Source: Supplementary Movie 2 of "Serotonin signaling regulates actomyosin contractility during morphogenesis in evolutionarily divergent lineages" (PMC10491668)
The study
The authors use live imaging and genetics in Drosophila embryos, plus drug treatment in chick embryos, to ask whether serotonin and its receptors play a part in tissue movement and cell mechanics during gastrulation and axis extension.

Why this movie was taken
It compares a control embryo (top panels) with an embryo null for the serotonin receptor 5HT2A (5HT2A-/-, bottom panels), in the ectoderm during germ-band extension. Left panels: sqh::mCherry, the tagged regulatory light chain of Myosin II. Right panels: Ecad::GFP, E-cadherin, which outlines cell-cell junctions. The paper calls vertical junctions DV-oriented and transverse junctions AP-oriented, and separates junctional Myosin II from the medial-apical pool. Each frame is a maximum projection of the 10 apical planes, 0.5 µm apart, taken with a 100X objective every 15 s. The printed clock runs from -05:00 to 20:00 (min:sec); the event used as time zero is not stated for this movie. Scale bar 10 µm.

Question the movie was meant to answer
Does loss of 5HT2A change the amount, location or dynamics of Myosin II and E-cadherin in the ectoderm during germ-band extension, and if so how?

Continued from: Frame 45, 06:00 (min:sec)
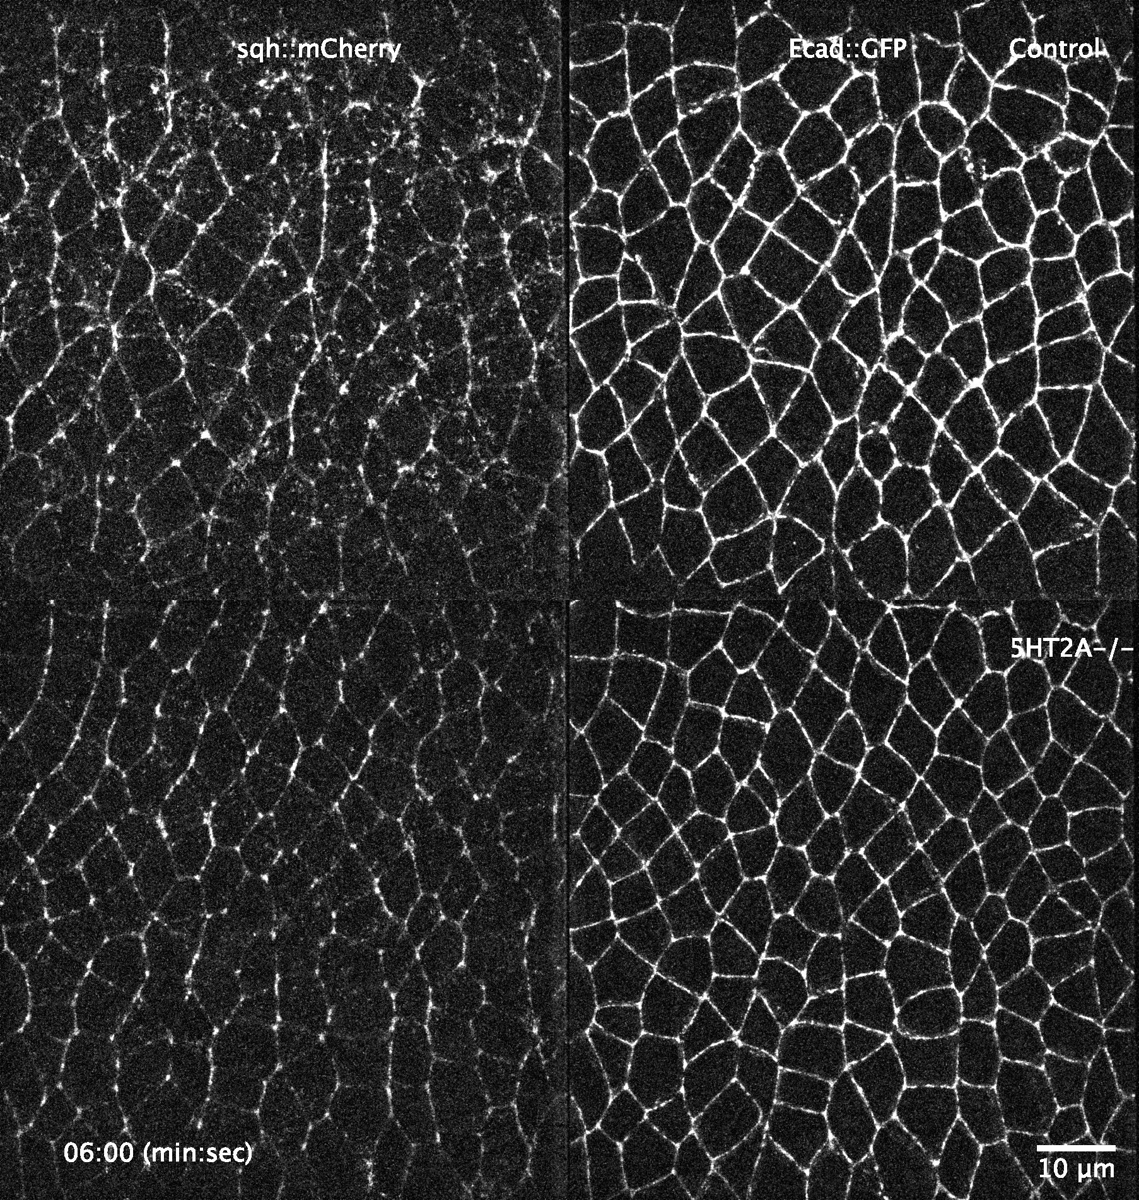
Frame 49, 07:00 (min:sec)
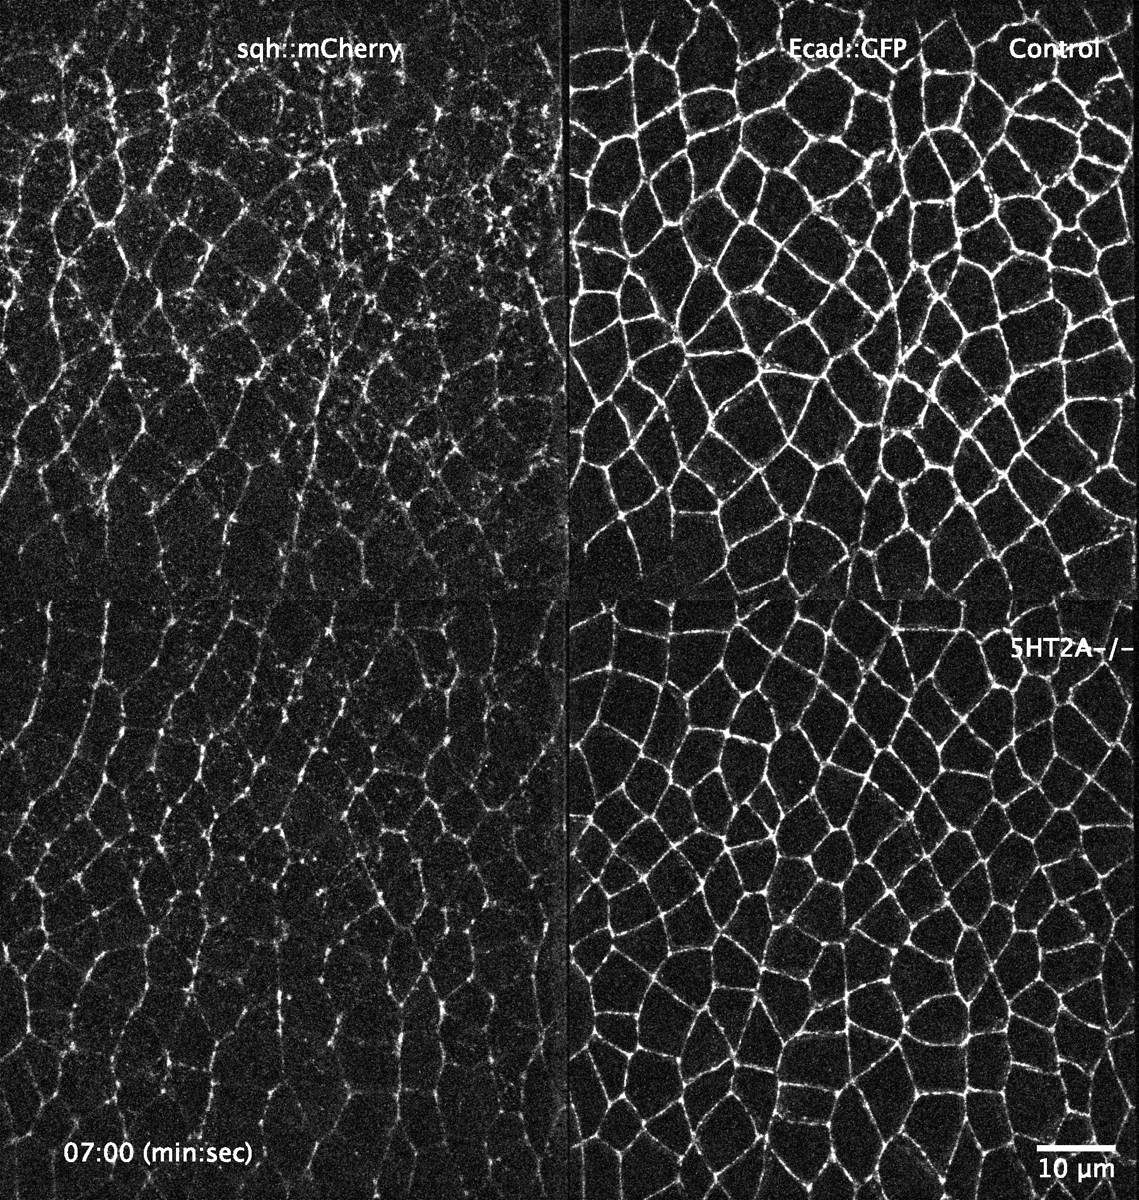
The control ectoderm goes through another burst of medial-apical contraction as its extension reaches its fastest pace so far. Myosin II clusters spread across the upper and mid-right cells around 06:30–06:45 and thin slightly by 07:00. By then a long DV line stands out from mid-field into the lower rows, along the flank of the small apices. This order fits medial pulses feeding junctional pulling, but one sequence cannot prove it. Control cells spread along AP at about 5% per minute and converge along DV nearly as fast; mutant cells extend about half as fast. Two control groups, in the right mid-field and at upper left, complete exchanges around 06:15–06:30, with DV neighbours meeting where AP neighbours have parted.

The small apices remain stacked along DV beside the line. The lowest has become a smoother, rounder ring, perhaps because its cortex is now evenly tensed. In the upper mid-field, E-cadherin has gathered into bright clumps at a narrow contact, probably another site where membrane is crowding as apices contract.

Mutant Myosin II shows no comparable medial burst, but its DV junctions gain slightly, to about 80% of control by 06:45. E-cadherin remains continuous and finer. The deficit is now much larger in the medial than in the junctional pool.

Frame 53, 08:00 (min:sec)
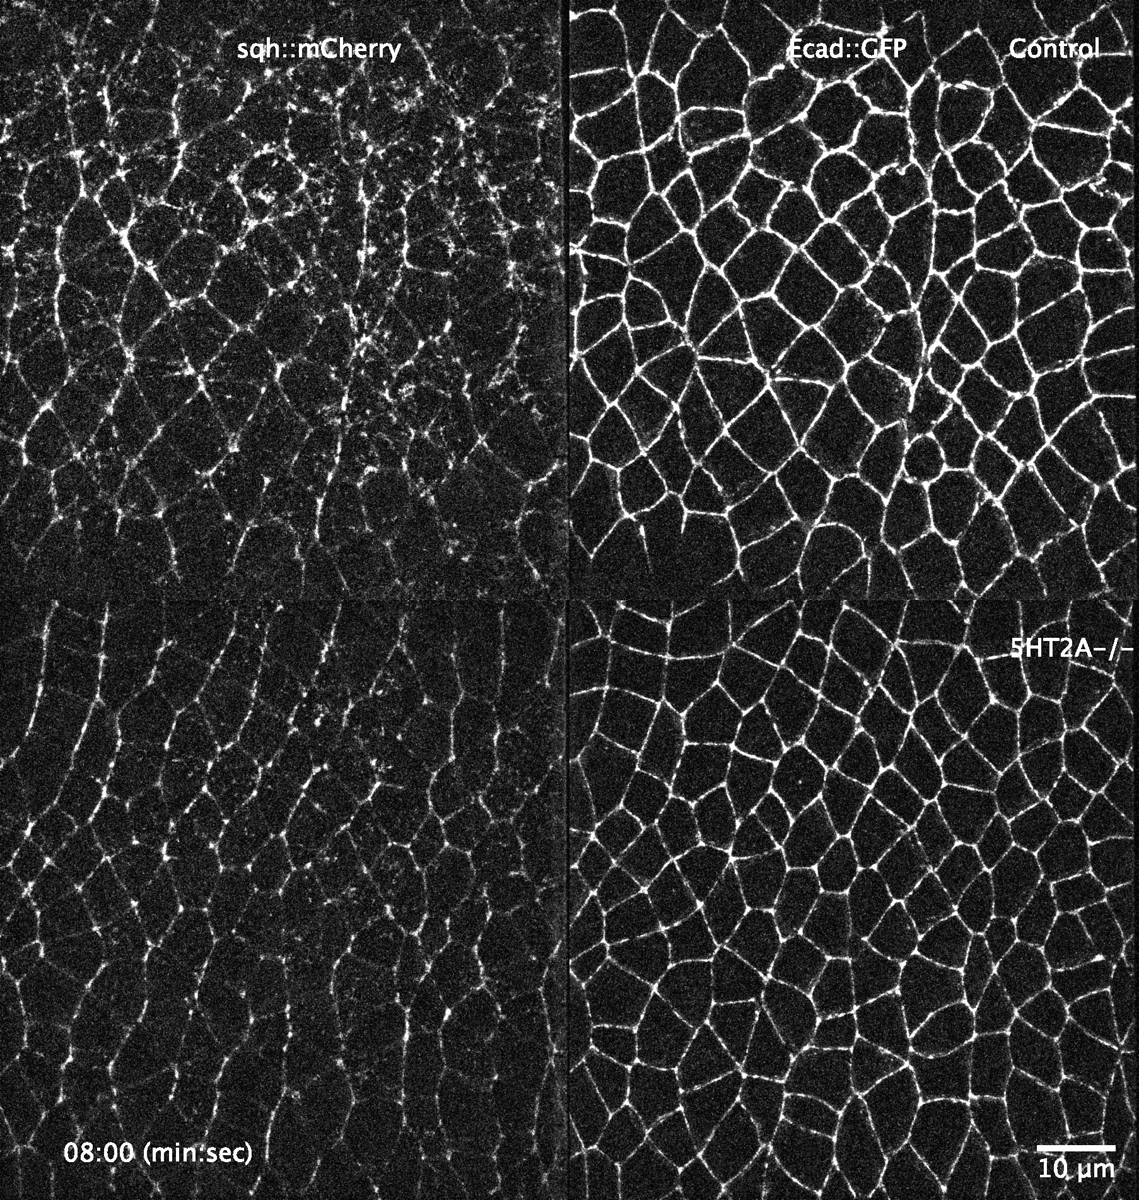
The control ectoderm contracts again, this time with medial-apical Myosin II gathering around the stack of small mid-field apices. Myosin II on the DV line beside them weakens around 07:30, recovers along its upper part by 07:45 and stays strong at 08:00 as clusters crowd its flank. Junctional and medial Myosin II rise almost together here, so this cycle does not show that medial pulses come first. The small apex above the round one narrows towards a wedge, and E-cadherin thickens along the adjoining DV line, probably as membrane is drawn together.

The sheet also elongates. Control cells shift along AP by about 1.3 µm at one side of the field and 3 µm at the other, a gradient that uniform drift cannot make and that amounts to about 4% extension in a minute. The mutant extends by about 1.5%. In the right half and the upper mid-field of the control, AP neighbours have parted and DV neighbours begin to meet between them by 07:45; two mutant groups reach the same stage by about 07:30.

Mutant DV-junction Myosin II declines by nearly a tenth from 06:45 to 08:00 without recovering. A few medial puncta appear, but both pools remain below control, and E-cadherin stays finer.

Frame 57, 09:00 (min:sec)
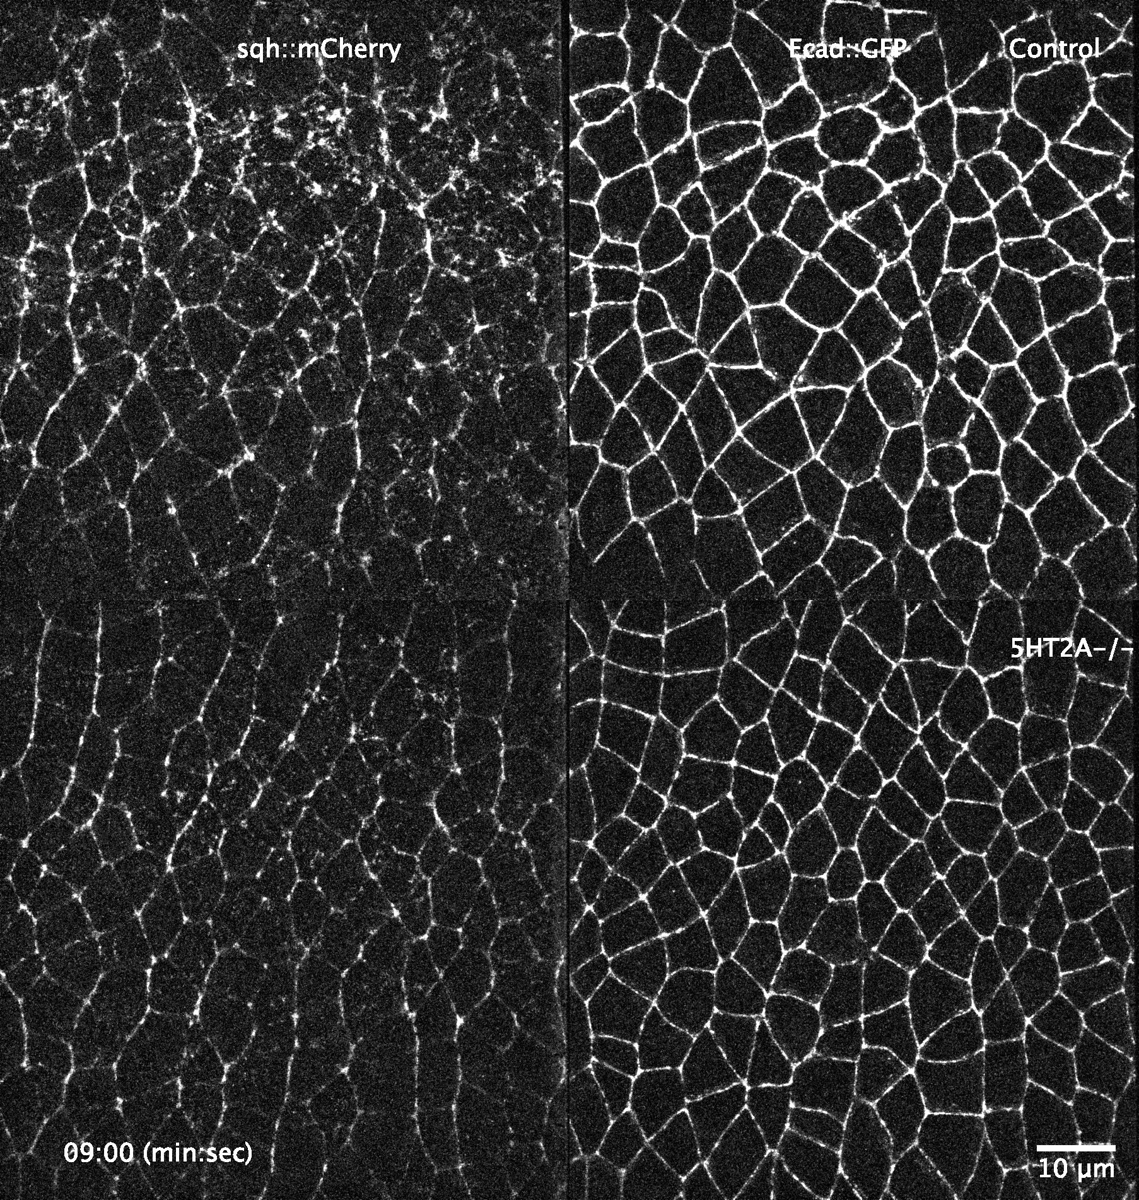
The control ectoderm releases contraction around the stacked mid-field apices while it gathers force farther up. Medial-apical Myosin II thins beside the DV line, then concentrates in the upper rows by 08:45–09:00. A wedge-shaped apex along the line widens steadily over the minute, probably recoiling as local pulling eases; the DV Myosin II line persists, and the small round apex below flattens.

In the right half of the field a four-cell contact has opened into a clear new junction between DV neighbours by 09:00, carrying little Myosin II, as expected once the contracting junction is gone. A vertex farther left that held a Myosin II star at 08:00 separates into two, joined by a short oblique junction with patchy E-cadherin, as the star weakens. Control cells shift about 3 µm along AP on one side of the field and 1.3 µm on the other, so the tissue extends by about 4% in the minute.

Mutant DV-junction Myosin II stays low to 08:30 and partly recovers by 08:45, with scattered medial puncta. Two mutant groups, in mid-field and on the left, complete exchanges at about 08:15–08:30, and the mutant sheet extends at about 2% per minute. Exchange and extension therefore continue without 5HT2A, but more slowly.

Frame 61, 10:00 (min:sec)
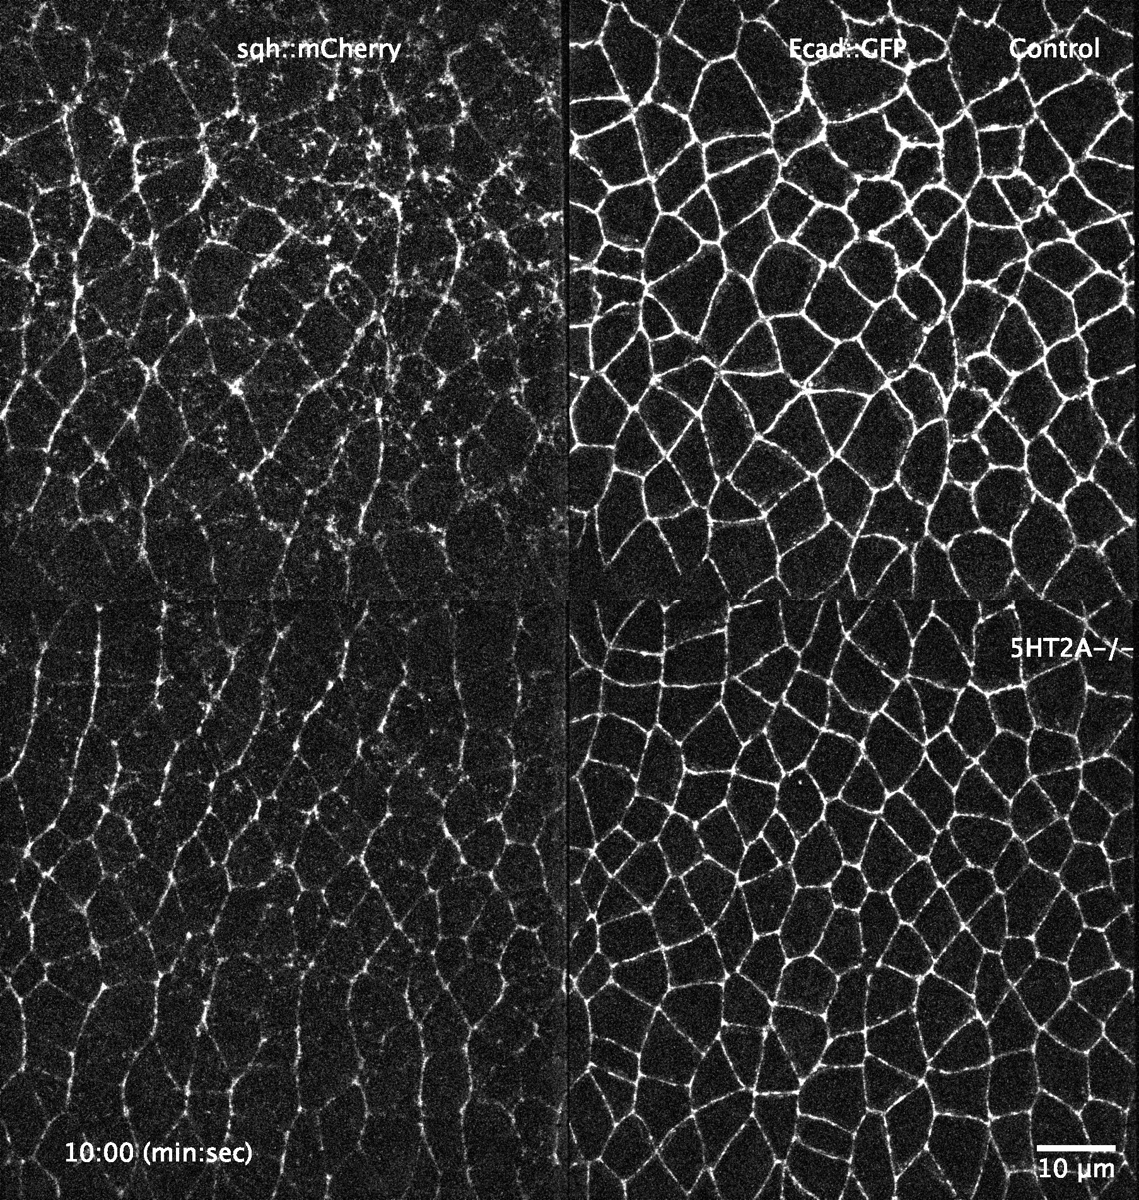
The control ectoderm moves its contraction back from the upper rows into the mid-field, and the released apices contract again. Medial-apical Myosin II thins in the upper left and gathers toward the mid-right by 09:45–10:00. There, the wedge-shaped apex that had widened narrows once more, and its E-cadherin becomes beaded, probably as membrane crowds under renewed pulling. The small round apex below regains its rounder outline. These reversals suggest pulses without a lasting ratchet in these cells.

The two vertices that had separated by 09:00 draw back together by 09:30, with Myosin II again forming a star there, so that opening was reversible. Elsewhere, remodelling does advance: at left mid-field, AP neighbours lose their DV junction by about 09:30 and the cells above and below meet by 10:00. A continuous multicellular DV line on the left strengthens as medial clusters thin. The control keeps extending at about 4% per minute, twice the mutant rate.

Mutant DV-junction Myosin II stays level in thin lines and medial clusters remain scarce. Its polarity persists, and the medial pool remains the more reduced of the two.

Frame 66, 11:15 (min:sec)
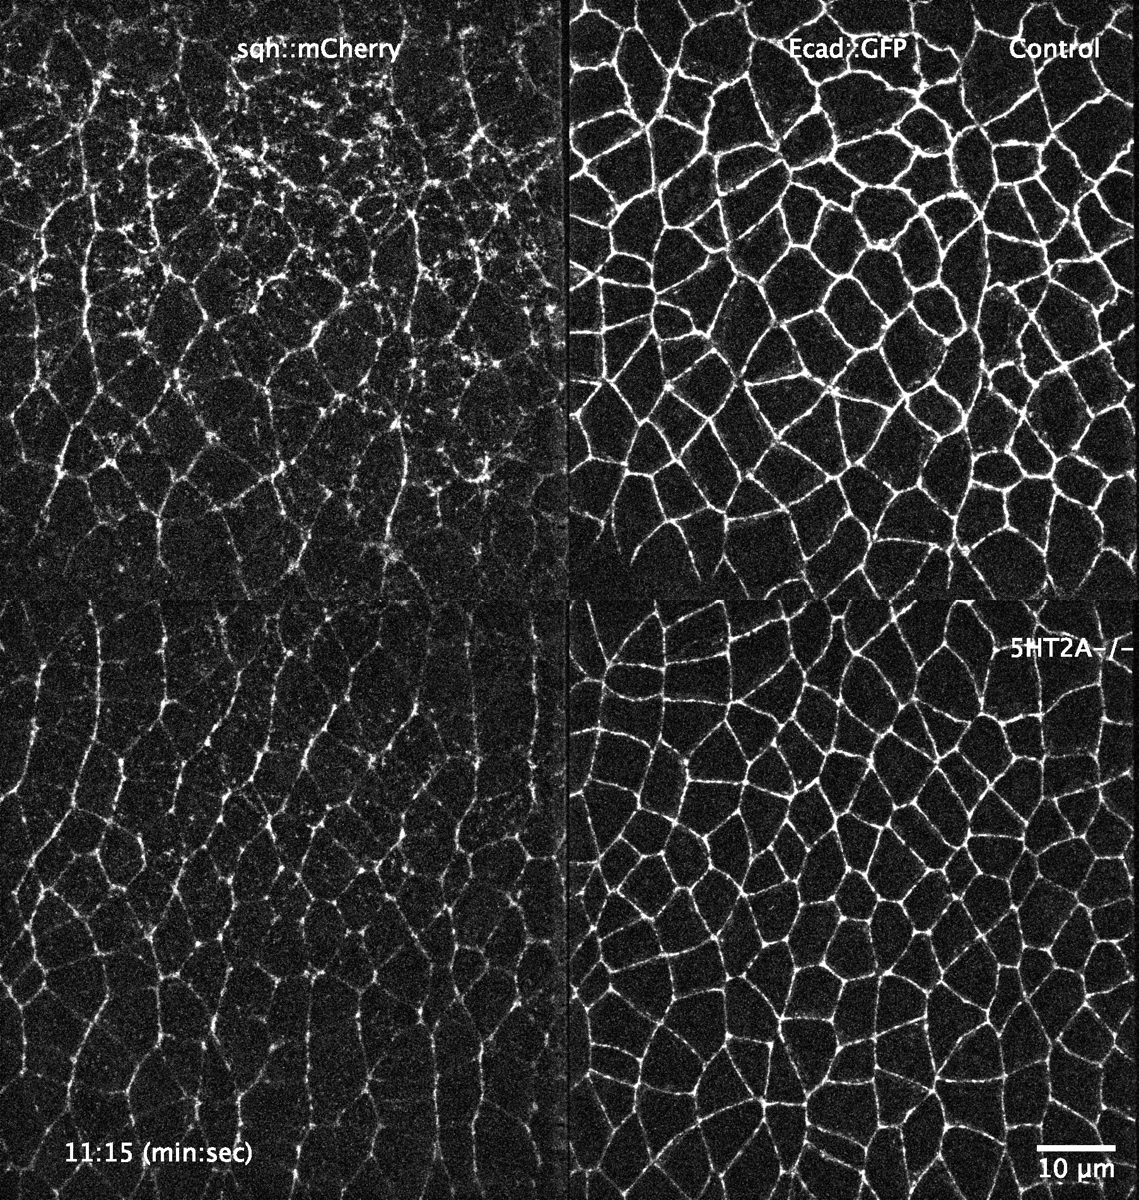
The control ectoderm gathers its strongest medial-apical contraction so far toward its upper rows. Myosin II clusters are finer and more dispersed at 10:15, then coarsen from 10:45, and by 11:15 they join into streaks that run across several cells, some along AP. Upper-row E-cadherin outlines become wavy and stay bright, as if apical pulling shortens the membrane's span faster than junctional material is removed. Long DV Myosin II lines persist below, so the two pools dominate in different regions at this moment.

Among the small mid-field apices, the round one becomes wider along AP by 10:45 and stays flattened. The beaded apex above it opens, then narrows again, another reversible cycle. At left mid-field the contact gained at 10:00 persists and lengthens, so that exchange is stable. Control cells in mid-field and farther right shift 2–3 µm along AP, more than those at far left, so the sheet still extends, now at just under 3% per minute.

Mutant Myosin II holds steady as thin, fairly regular DV lines with bright vertices. It mounts no comparable medial burst, and its outlines stay smooth and fine. The mutant nevertheless extends almost as fast as control in this interval, and a group in its upper mid-field exchanges neighbours at about 10:15.

